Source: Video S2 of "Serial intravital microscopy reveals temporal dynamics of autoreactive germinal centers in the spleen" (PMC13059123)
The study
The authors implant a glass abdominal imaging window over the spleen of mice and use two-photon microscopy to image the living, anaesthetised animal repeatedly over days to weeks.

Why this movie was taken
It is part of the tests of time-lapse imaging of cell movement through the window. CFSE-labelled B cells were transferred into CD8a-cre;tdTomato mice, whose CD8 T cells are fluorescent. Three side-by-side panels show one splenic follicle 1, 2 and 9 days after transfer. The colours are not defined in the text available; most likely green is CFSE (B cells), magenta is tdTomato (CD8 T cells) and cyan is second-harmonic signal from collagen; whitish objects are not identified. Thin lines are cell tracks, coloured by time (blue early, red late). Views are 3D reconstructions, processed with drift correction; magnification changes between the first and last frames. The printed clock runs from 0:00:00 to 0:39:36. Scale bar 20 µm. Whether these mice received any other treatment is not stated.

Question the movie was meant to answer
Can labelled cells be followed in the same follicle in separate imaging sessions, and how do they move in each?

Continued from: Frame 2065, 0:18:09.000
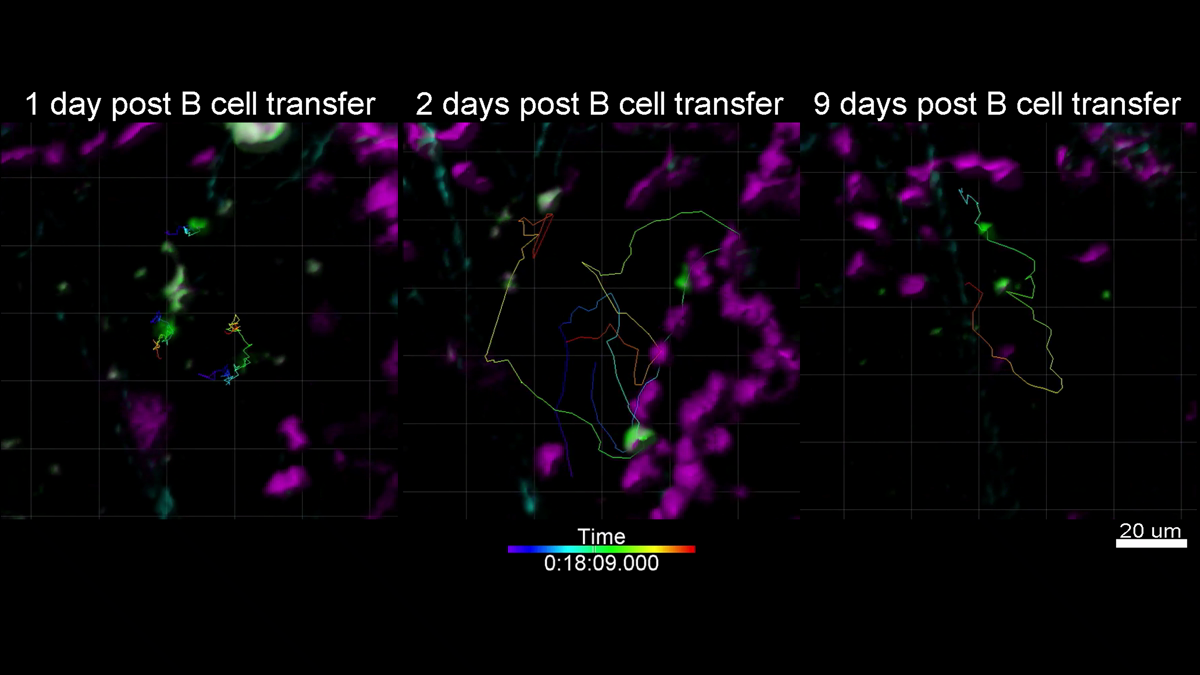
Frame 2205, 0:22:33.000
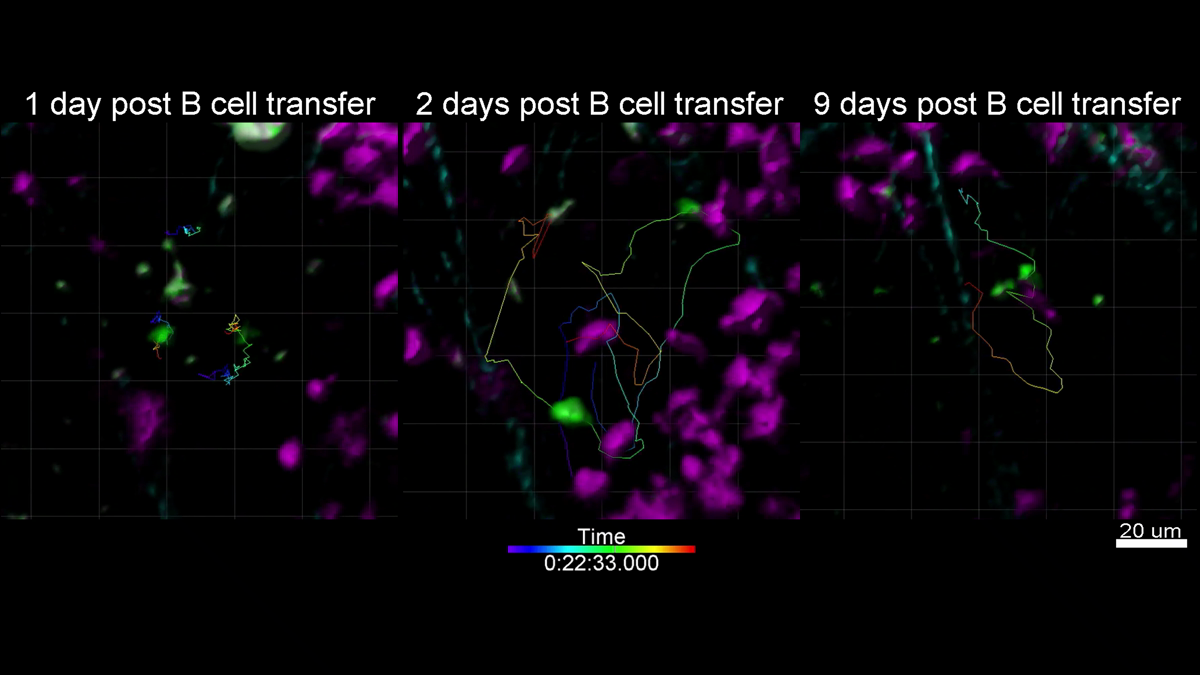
On day 2, both probable donor B cells end a border phase and crawl back into the follicle at full amoeboid speed. The first stays rounded against the CD8 T cells until about 19 minutes, then leaves, covering roughly 28 µm at about 8 µm/min on average and nearer 10 at the end. It stretches and rounds up repeatedly, as expected of protrusion and rear contraction. A CD8 T cell lies close below it near 20–21 minutes and is then left behind, so any B–T contact was brief. The second runs some 20 µm along the T cells' edge until 20.4 minutes, then turns sharply inward. A CD8 T cell also appears inside the follicle and lingers, so the border is permeable, though depth could mislead.

On day 9, the moving B cell covers about 14 µm between 18.7 and 20.4 minutes, then slows beside the stationary one. Their signals overlap at 22 minutes and separate again by 22.5, confirming two cells.

On day 1, the upper round cell fades out by 21.5 minutes where its track ends, probably leaving the imaged depth. Its apparent restraint may therefore partly reflect short observation.

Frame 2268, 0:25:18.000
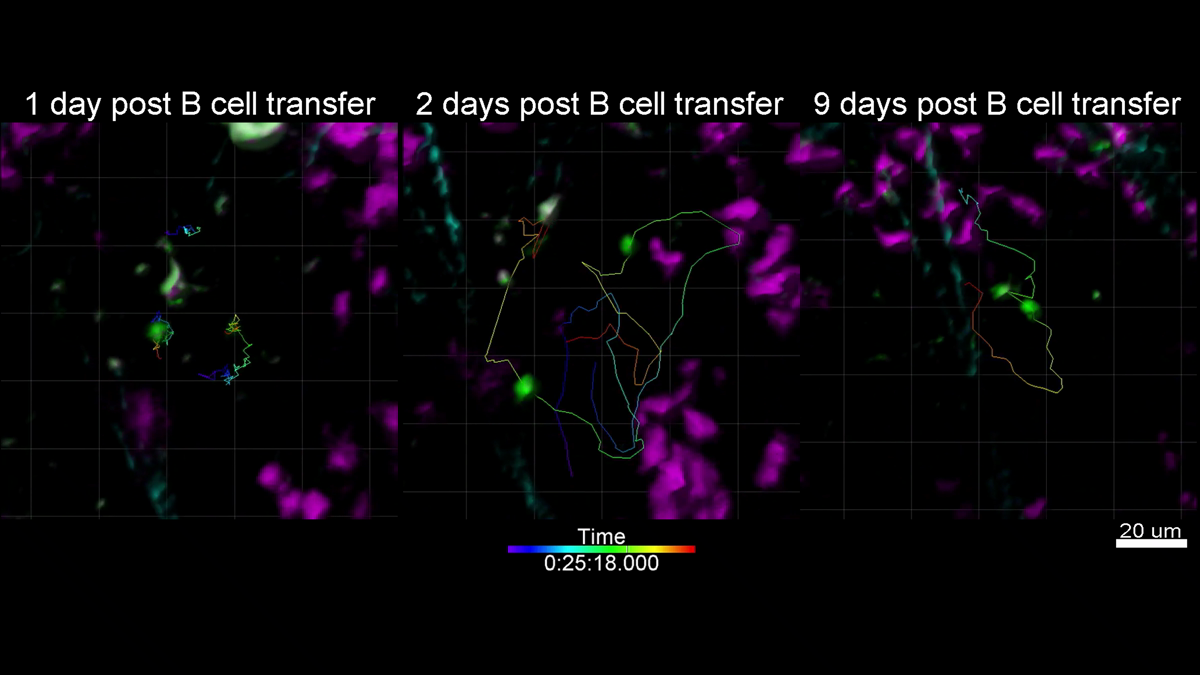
On day 2, both probable donor B cells keep searching in run-and-pause fashion, and the follicle admits a fast CD8 T cell. The first B cell advances about 14 µm, hesitating near 23.5 minutes before moving on. The second, now clear of the T-cell border, moves about 20 µm into the follicle, near 7 µm/min. It dims around 24–25 minutes but brightens again along the same track, supporting movement in depth.

One CD8 T cell apparently crosses the sparse interior, covering some 25 µm at about 9 µm/min and ending within roughly 10–15 µm of the second B cell; no contact is resolved. The T cell that had lingered inside fades by 24.7 minutes.

On day 9, a CD8 T cell slips between the two B cells for about a minute, then disappears. The mobile B cell moves about 9 µm past its stationary neighbour, mostly early, then slows. Their proximity therefore looks like a close pass or brief contact.

On day 1, the left-hand round cell barely moves, while a dimmer neighbour fades, probably leaving the imaged depth.

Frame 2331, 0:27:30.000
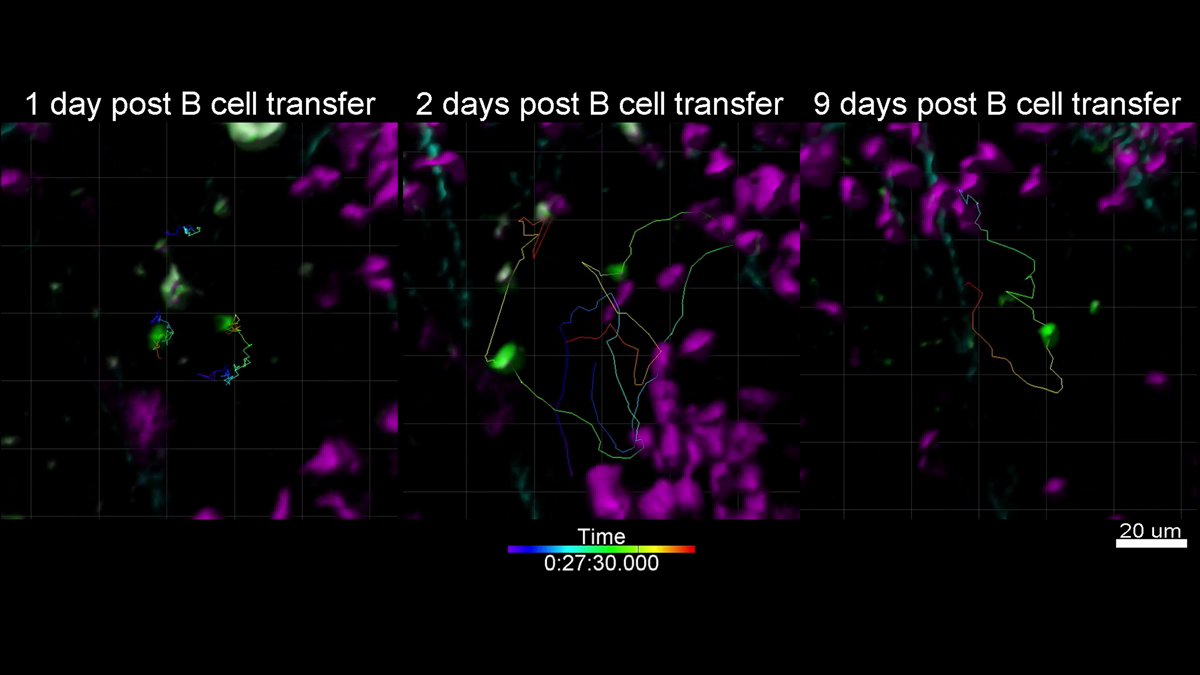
On day 2, CD8 T cells now push into the follicle while the two tracked donor B cells are mostly pausing. From about 26.4 minutes one CD8 T cell, previously lingering in the interior, crosses roughly 16–20 µm in a minute and ends beside the second B cell. Another T cell near that B cell had already left within a minute, so T cells seem to scan and pass; no contact is resolved. Others string out from the border at some 8 µm/min, although collagen sharpening nearby suggests that a depth shift adds to their number.

The first B cell barely advances until about 27 minutes, then elongates and moves 5–6 µm in half a minute. The second waits, then creeps about 8 µm. A third, dimmer CFSE signal comes into view near the small pale objects at the start of this interval and moves several micrometres to the lower one by 27 minutes. Since both other cells are still bright, it is probably another donor B cell.

On day 9, the mobile B cell draws away along its track, then slows, while its stationary neighbour dims, so their proximity was transient. On day 1, the faded neighbour brightens again at its track, supporting movement in depth.

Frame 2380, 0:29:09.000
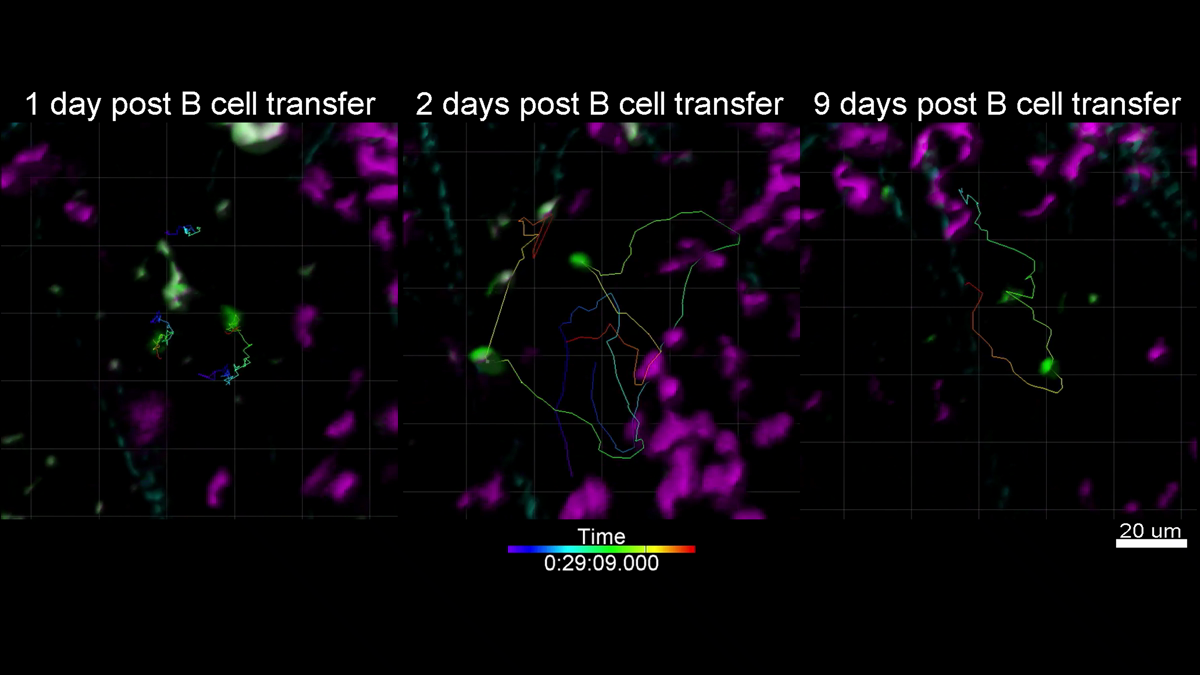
On day 2 the two tracked donor B cells swap rhythm, as expected if each B cell sets its own run-and-pause cycle. The second leaves its pause, covering about 11 µm in 1.6 minutes (near 7 µm/min) and going fastest in the last half minute. It first looks dim and flattened, then bright and compact again, through shape change, depth change or both. The CD8 T cell that had come alongside is no longer there, so that proximity was brief too. The first B cell drifts only 5–6 µm, mostly early, then nearly stops. Both are now at sharp bends in their drawn tracks. The third CFSE signal hugs the lower small pale object, about 20 µm from the still bright first cell, so these are separate; whether it touches a stromal cell or macrophage there is not resolved.

CD8 T cells keep crawling and stretching along the border, with no clear further push into the follicle.

On day 9, the mobile B cell resumes steady travel, about 9 µm at 5–6 µm/min, while its dim neighbour stays put. A small CFSE signal brightens among the CD8 T cells, perhaps another B cell entering the imaged depth. On day 1, the two lower cells barely move, the right one brightening and the left dimming.

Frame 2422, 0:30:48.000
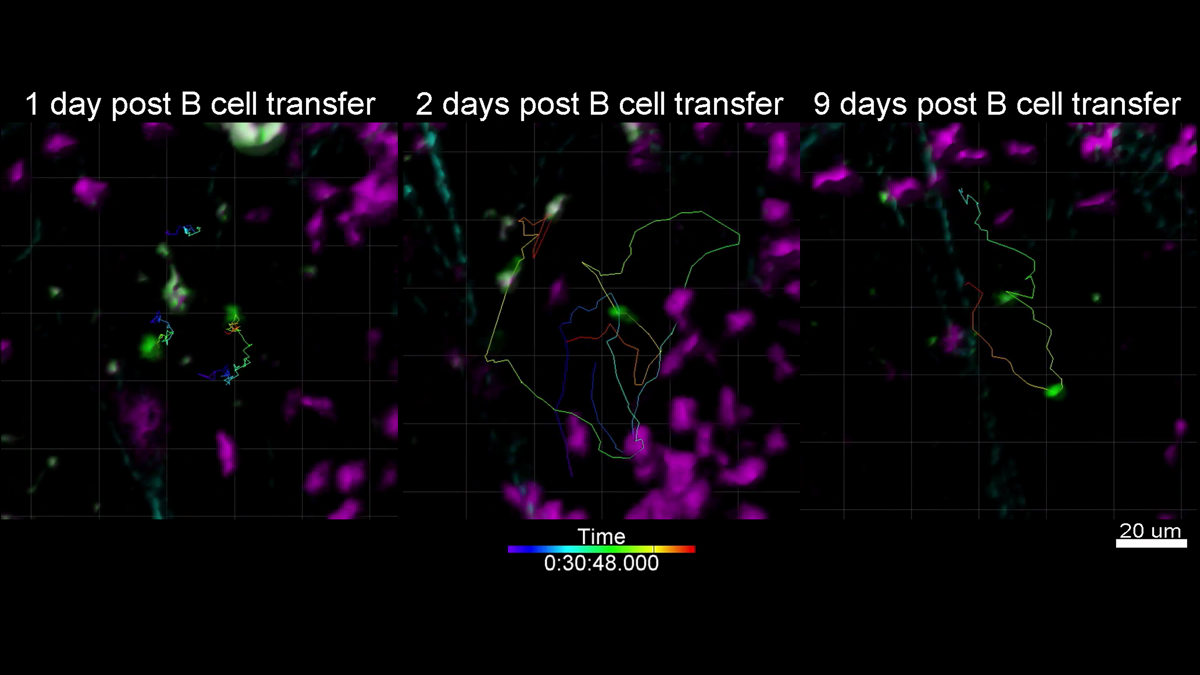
On day 2, one probable donor B cell reverses at its sharp bend and runs back toward the T-cell border, while another is lost from view. The second B cell dims and stretches along its new heading, then covers about 18 µm in 1.65 minutes (near 11 µm/min). Its fastest step comes last, ending some 15 µm from the nearest border T cell. Stretching fits repolarisation with a new leading edge; whether a chemokine gradient or random turning drives it is unknown.

The first B cell pauses and dims until 30.25 minutes, then its signal disappears, probably by leaving the imaged depth. The third CFSE signal, beside the lower pale object, is already visible at 30.25 minutes while the first cell remains, and brightens as that cell vanishes. The drawn track jumps straight between them, but one cell would need roughly 45 µm/min, implausible for amoeboid crawling. So this is almost certainly a different B cell, and the track joins two.

The day 9 mobile B cell advances about 7 µm, mostly in the first half minute, then slows where its track turns back. Day 1 cells only shift locally.

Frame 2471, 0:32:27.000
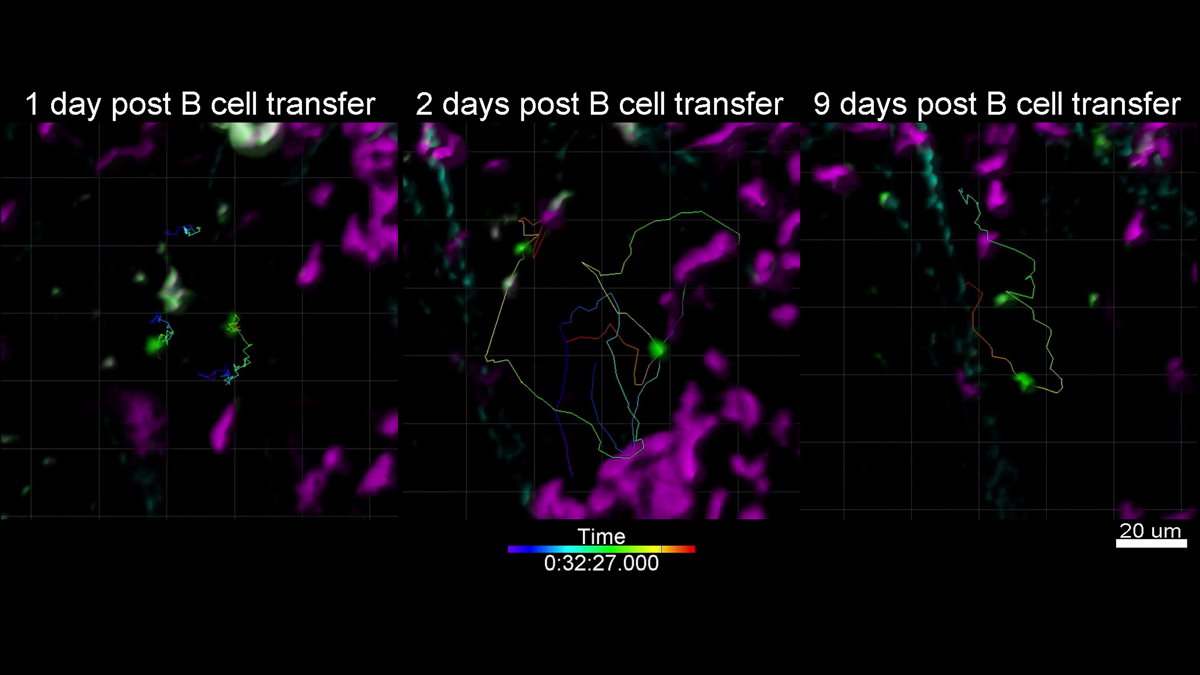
On day 2 one probable donor B cell shows a full amoeboid step, from hesitation through polarisation and run to rounding up at the T-cell edge. The second B cell barely advances until 31.35 minutes, when a small CFSE extension or fragment lies ahead of it, perhaps a new leading edge. It then elongates along its heading and covers about 10 µm in half a minute (almost 20 µm/min, a brief burst), before moving only 4 µm more and becoming compact. A stretched CD8 T cell slides along the border and mostly away as it arrives; a dim remnant lies within roughly 6 µm, but no contact is resolved. Border T cells also merge into a denser mass, perhaps partly by depth change.

The other CFSE-bright cell creeps about 6 µm, separating from the lower pale object, so any association there was brief.

On day 9, the mobile B cell has turned back toward the collagen, moving about 8–9 µm and fastest initially, while its neighbour stays put. Day 1 cells remain locally restrained.

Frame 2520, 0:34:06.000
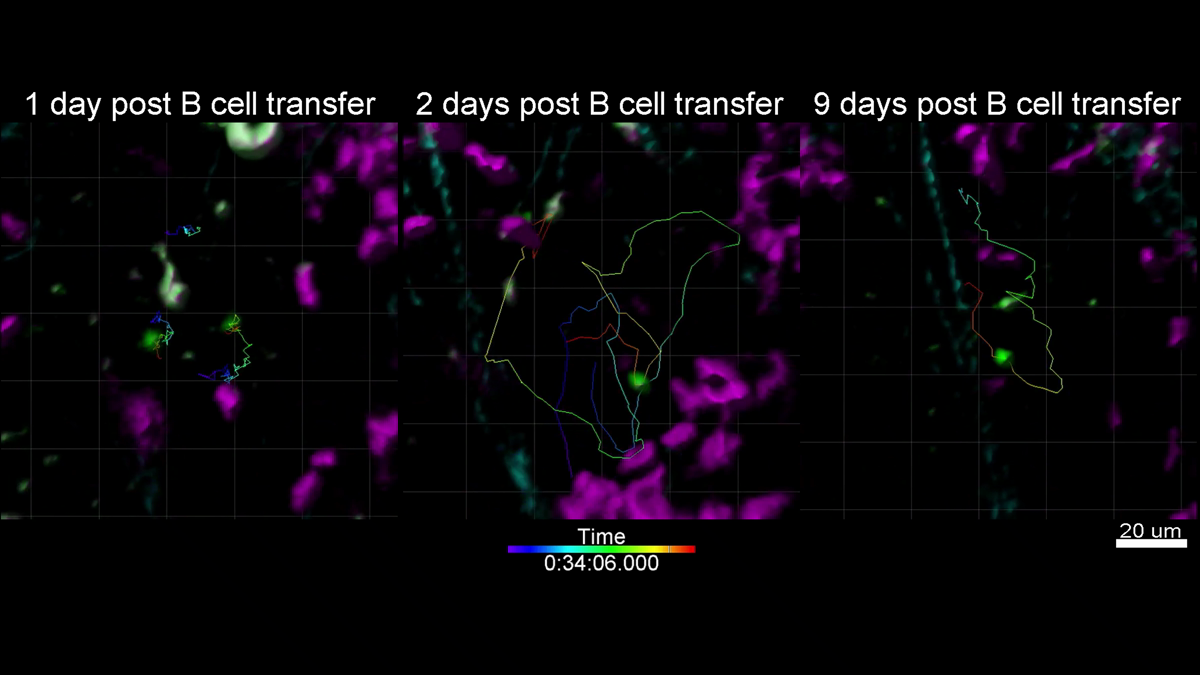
On day 2 the second probable donor B cell leaves the short pause reached after its burst and starts another amoeboid step. It stays in place until 33 minutes while elongating along its coming path, as expected of polarisation before movement. It then covers about 6 µm in half a minute (near 11 µm/min), stretched into a crescent, and 4 µm more before rounding up at another sharp track bend. It runs alongside the CD8 T cells, whose nearest edge ends some 7–8 µm away.

Those T cells loosen from a dense mass into a chain and a ring around an unlabelled space, probably by crawling plus some depth change. The other CFSE-bright cell flattens, dims and disappears as a CD8 T cell appears at its site, probably leaving the imaged depth; no contact is resolved.

On day 9, the mobile B cell moves about 9 µm toward the collagen, slowing at the end. Day 1 B cells stay put, while a nearby CD8 T cell creeps closer and rounds up.

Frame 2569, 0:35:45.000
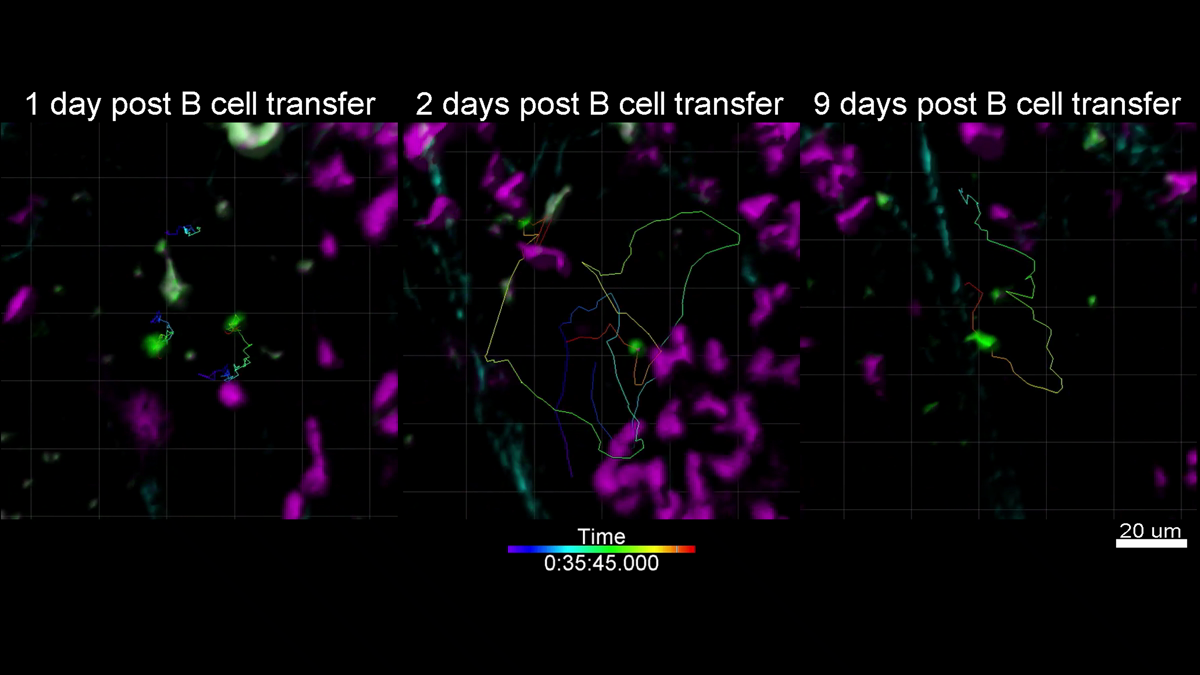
On day 2 the second probable donor B cell turns away from the T-cell border at its sharp bend and crawls back into the follicle, again shaping itself before moving. It barely advances until about 34.7 minutes while dimming and elongating along its new heading. It then covers roughly 9 µm in the next minute as a stretched body and ends round and compact, consistent with rear contraction drawing the cell together.

The CD8 T cells spread into separate, curved cells, and one reaches within about 2–4 µm of the B cell, though contact is not resolved. Their small ring dissolves and a wider one appears elsewhere, arguing against a fixed structure at the first ring's centre. Collagen sharpens too, so a depth shift may contribute.

CFSE signal reappears near where the other B cell vanished, fitting movement in depth, though identity is uncertain.

On day 9, the mobile B cell moves about 8 µm, fastest early, then stretches out beside the collagen. Day 1 B cells stay locally restrained.

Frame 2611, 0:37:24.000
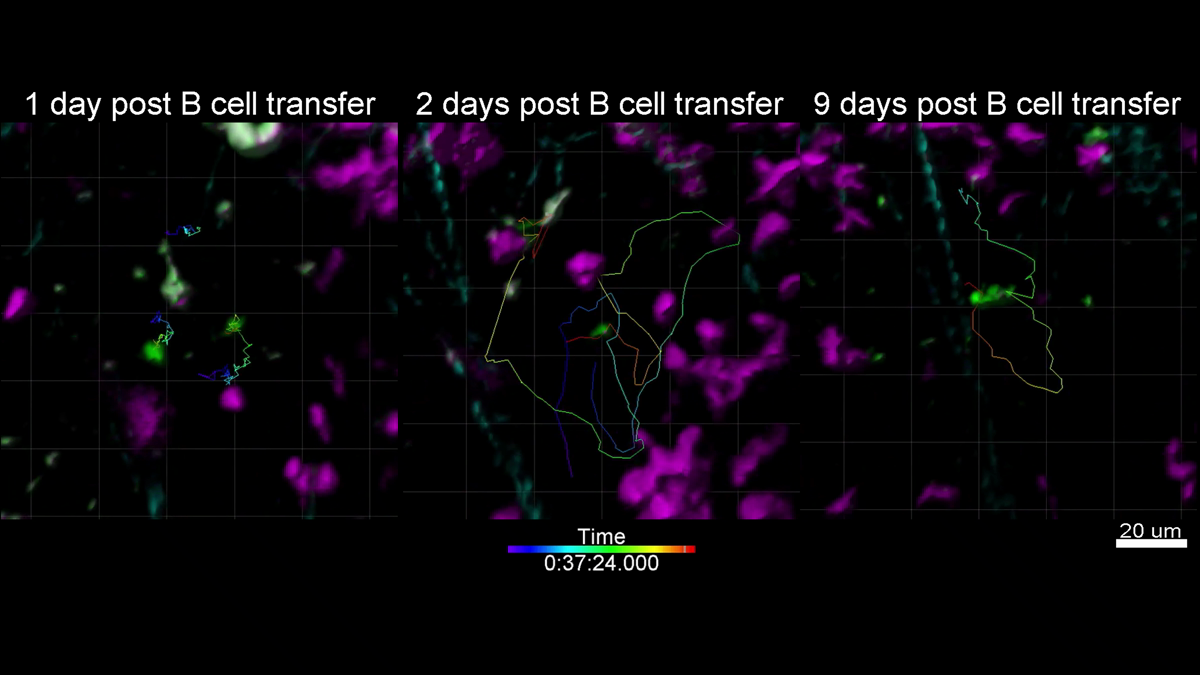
On day 2 the second probable donor B cell continues its run into the follicle, again in uneven steps. It covers roughly 13 µm, about 7 of them between 36.3 and 36.9 minutes (near 13 µm/min). It dims almost to nothing on the way, then reappears where its track bends, stretched along the path ahead. The continuous track favours movement in depth, and the shape suggests repolarisation.

CD8 T cells also move on their own courses. One leaves the border cluster and crawls about 10 µm along the follicle edge, ending nearly 20 µm from the B cell, so their approach was brief. Another rounds up and crosses some 12 µm into the interior. The other B cell brightens beside the pale object, then dims again, probably through depth.

On day 9, the mobile B cell moves some 12 µm alongside the collagen, fastest early, and reaches its neighbour, which has elongated. Their CFSE signals merge, consistent with contact, though overlap in projection is possible. Day 1 B cells stay locally restrained.

